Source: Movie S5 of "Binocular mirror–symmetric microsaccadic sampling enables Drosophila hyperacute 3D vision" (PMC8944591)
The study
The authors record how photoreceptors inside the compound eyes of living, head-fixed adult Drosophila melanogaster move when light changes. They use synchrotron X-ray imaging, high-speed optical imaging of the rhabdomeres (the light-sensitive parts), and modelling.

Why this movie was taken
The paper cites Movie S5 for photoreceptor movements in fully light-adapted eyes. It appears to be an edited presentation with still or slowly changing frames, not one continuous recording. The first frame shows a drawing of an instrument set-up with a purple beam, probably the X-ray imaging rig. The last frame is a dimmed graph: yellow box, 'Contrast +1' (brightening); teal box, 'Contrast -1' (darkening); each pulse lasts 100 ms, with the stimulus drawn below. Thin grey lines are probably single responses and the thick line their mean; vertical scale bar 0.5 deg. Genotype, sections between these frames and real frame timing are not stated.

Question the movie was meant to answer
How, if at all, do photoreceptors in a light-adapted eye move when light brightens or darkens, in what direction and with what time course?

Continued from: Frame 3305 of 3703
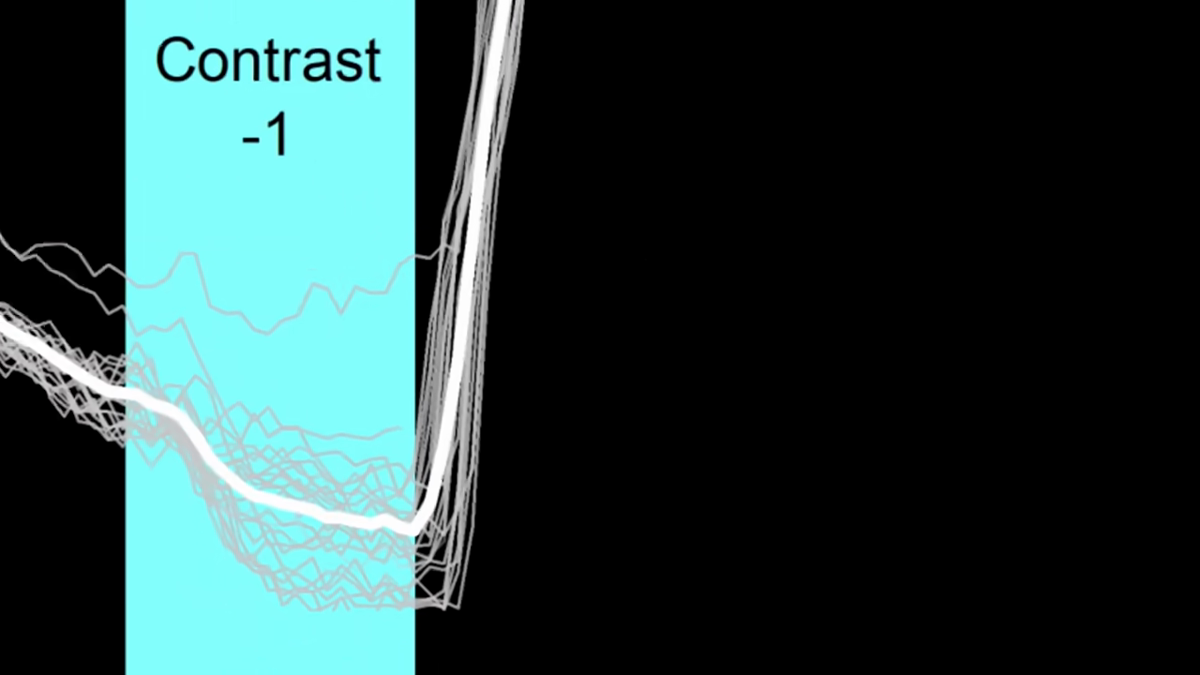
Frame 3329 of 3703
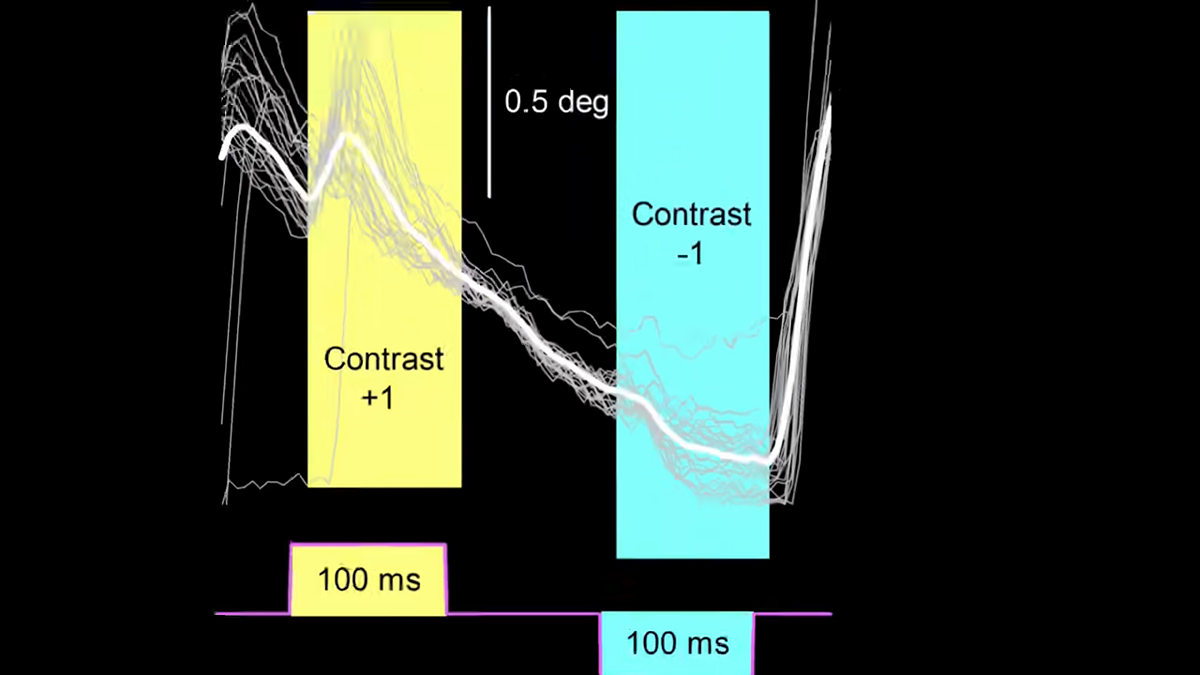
Equal upward steps in light contract the photoreceptors very unequally: on average the rise to +1 gives only a 0.16-degree twitch over about 25 ms, whereas the return from darkness gives at least 0.9 degrees in 40 ms. One response, probably the opening cycle, waits at its lowest level and then jumps at least 0.7 degrees at +1. The same step can therefore move the cells far when they are relaxed. In later cycles it arrives during recoil from the previous twitch, when many microvilli are probably still refractory and relative contrast is lower.

The +1 twitch collapses by about 0.37 degrees while light stays high, supporting rapid adaptation of PIP2 cleavage plus elastic recoil. Darkening adds only about 0.19 degrees of release, with no active reversal evident.

The stimulus is drawn about 10 ms ahead of the shaded phases. If that is real timing, dark release begins nearer 30 ms, and the +1 bump's delay favours real movement.

Correction: here only about a fifth of the average recoil, and perhaps a quarter in a typical response, precedes +1, against half in the enlarged trace. A few low-starting responses pull the early mean down, but that does not explain the whole gap, so the overlay may come from another recording or set of flies.

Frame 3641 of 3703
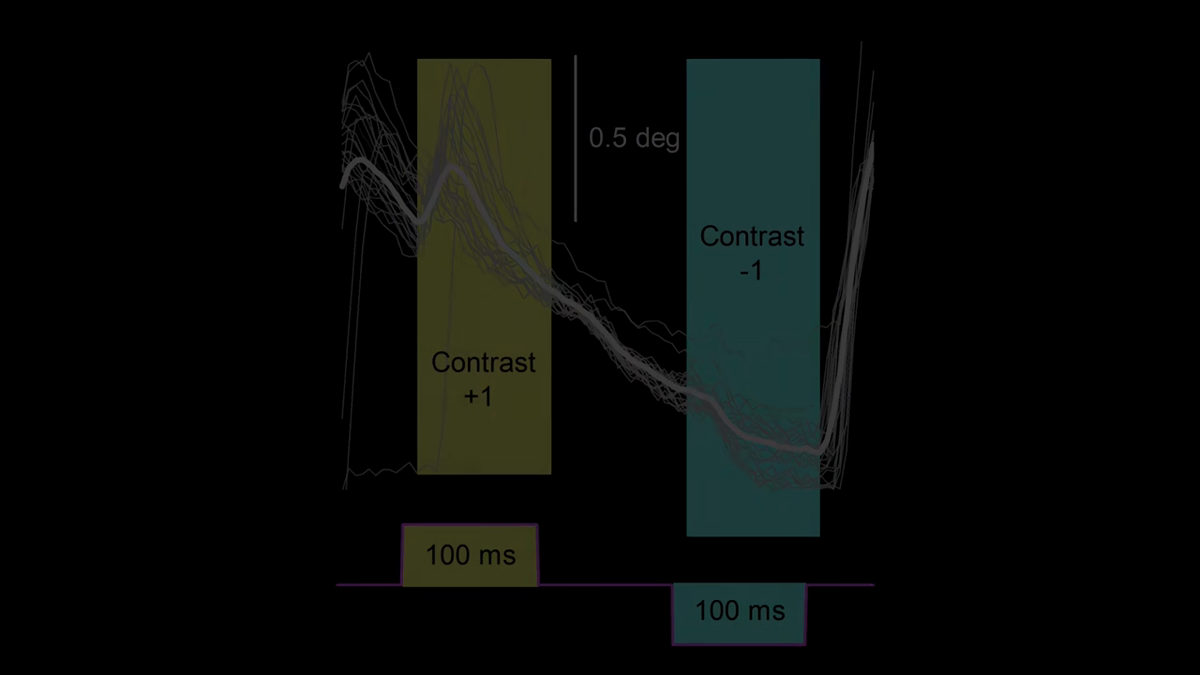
The photoreceptors make no new movement here: the finished overlay is held and faded, so the dimming is not darkness at the eye. Once zoomed out, the plot spans almost exactly one 400 ms cycle, and that cycle does not quite close. The mean ends about 0.13 degrees higher than it begins, although it is still rising steeply from the dark-phase floor. Over roughly 25 cycles this would add up to about 3 degrees, close to the slow shift of about 2.5 degrees seen earlier. Contraction on light return therefore slightly exceeds the combined release, at least on average; early cycles probably contribute most, and retinal muscle could contribute too.

The answer so far is that brightening contracts light-adapted photoreceptors, strongly after darkness, while darkening only hastens release. Direction across the eye remains unstated.

Correction: because that shift is missing from the overlay, the responses must have been aligned vertically, so their tight bundle between pulses and the opening response's "lowest level" do not show absolute position.

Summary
*Drosophila* photoreceptors move as they signal: in other work, light-activated PIP2 cleavage shrinks the rhabdomere's microvilli, and the cell twitches (PMC8894348). Here the pooled pseudopupil of a female fly reported those twitches as shifts in degrees of visual angle, and its camera image moved with the trace. During the sine sweep (frames 457-937), the cells jumped about 1 degree in about 0.1 s, recoiled over half a second, and still followed each cycle by about 0.45 degrees at 9-10 Hz before the swings merged into a band. The square sweep (1545-1937) gave jumps of up to about 2 degrees and decay under steady bright light, while the mean climbed about 3.7 degrees and then fell. During repeated 100 ms pulses (2057-2897), twitches after darkness peaked at about 1.8 degrees and weakened to about 0.5 on a shift of about 2.5 degrees. Later views (2905-3641) only enlarged or overlaid finished data. Rapid activation, adaptation, elastic recoil and PIP2 recovery probably shape each twitch; the slow shift may come from the photoreceptors, retinal muscle or head movement.

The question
The movie answers this partly. Brightening contracts the photoreceptors in one consistent trace direction. In the average cycle, light returning from darkness moves them at least 0.9 degrees in 40 ms, whereas +1 from mid-level adds only 0.16 degrees in about 25 ms before they recoil under steady light. Darkening hastens this recoil after about 20-30 ms, adding about 0.19 degrees of release, with no evident active reversal (frames 3305-3641). Frames 1545 and 2513 show the same asymmetry. The twitches run along nearly one axis of the camera view, but the eye's own axes are never labelled; elsewhere, microsaccades run back-to-front or south-to-north depending on eye region (PMC8894348). The adaptation state is not shown independently, and early cycles were still climbing. Data from only one sex, and perhaps one fly, are shown, and the mechanism is not tested. A companion movie of the study reports the same movement paths in histamine-less flies, whose photoreceptors cannot signal to muscle, which argues that the fast twitch needs no muscle.

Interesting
1. The response to +1 depends on history: about 0.7 degrees at the opening but about 0.16 on average later, though the overlay may be another recording. Microvillar refractoriness or contraction already present could limit it. Confidence is moderate to high for the effect, low for its cause. Varying the delay between light return and +1, at matched relative contrast, would test this.

2. Darkening briefly speeds release, which then nearly settles. Mid-level light may therefore hold some contraction that ends as PIP2 cleavage stops. Confidence is moderate. Vary pulse length and depth, and compare flies with slowed PIP2 resynthesis while imaging a PIP2 reporter.

3. The slow offset climbs, then partly reverses while stimulation continues, and in both sweeps it runs roughly 15-20 degrees off the twitch axis, so it is not simply accumulated twitch. Retinal muscle (known to move the retina under fixed lenses, PMC10103069), adaptation or head position could drive it. Confidence is high for the pattern, low for its source. Track the cornea as a fixed reference, silence retinal muscle, and test phospholipase C mutants (*norpA*), which should lose the phototransduction-driven twitches.

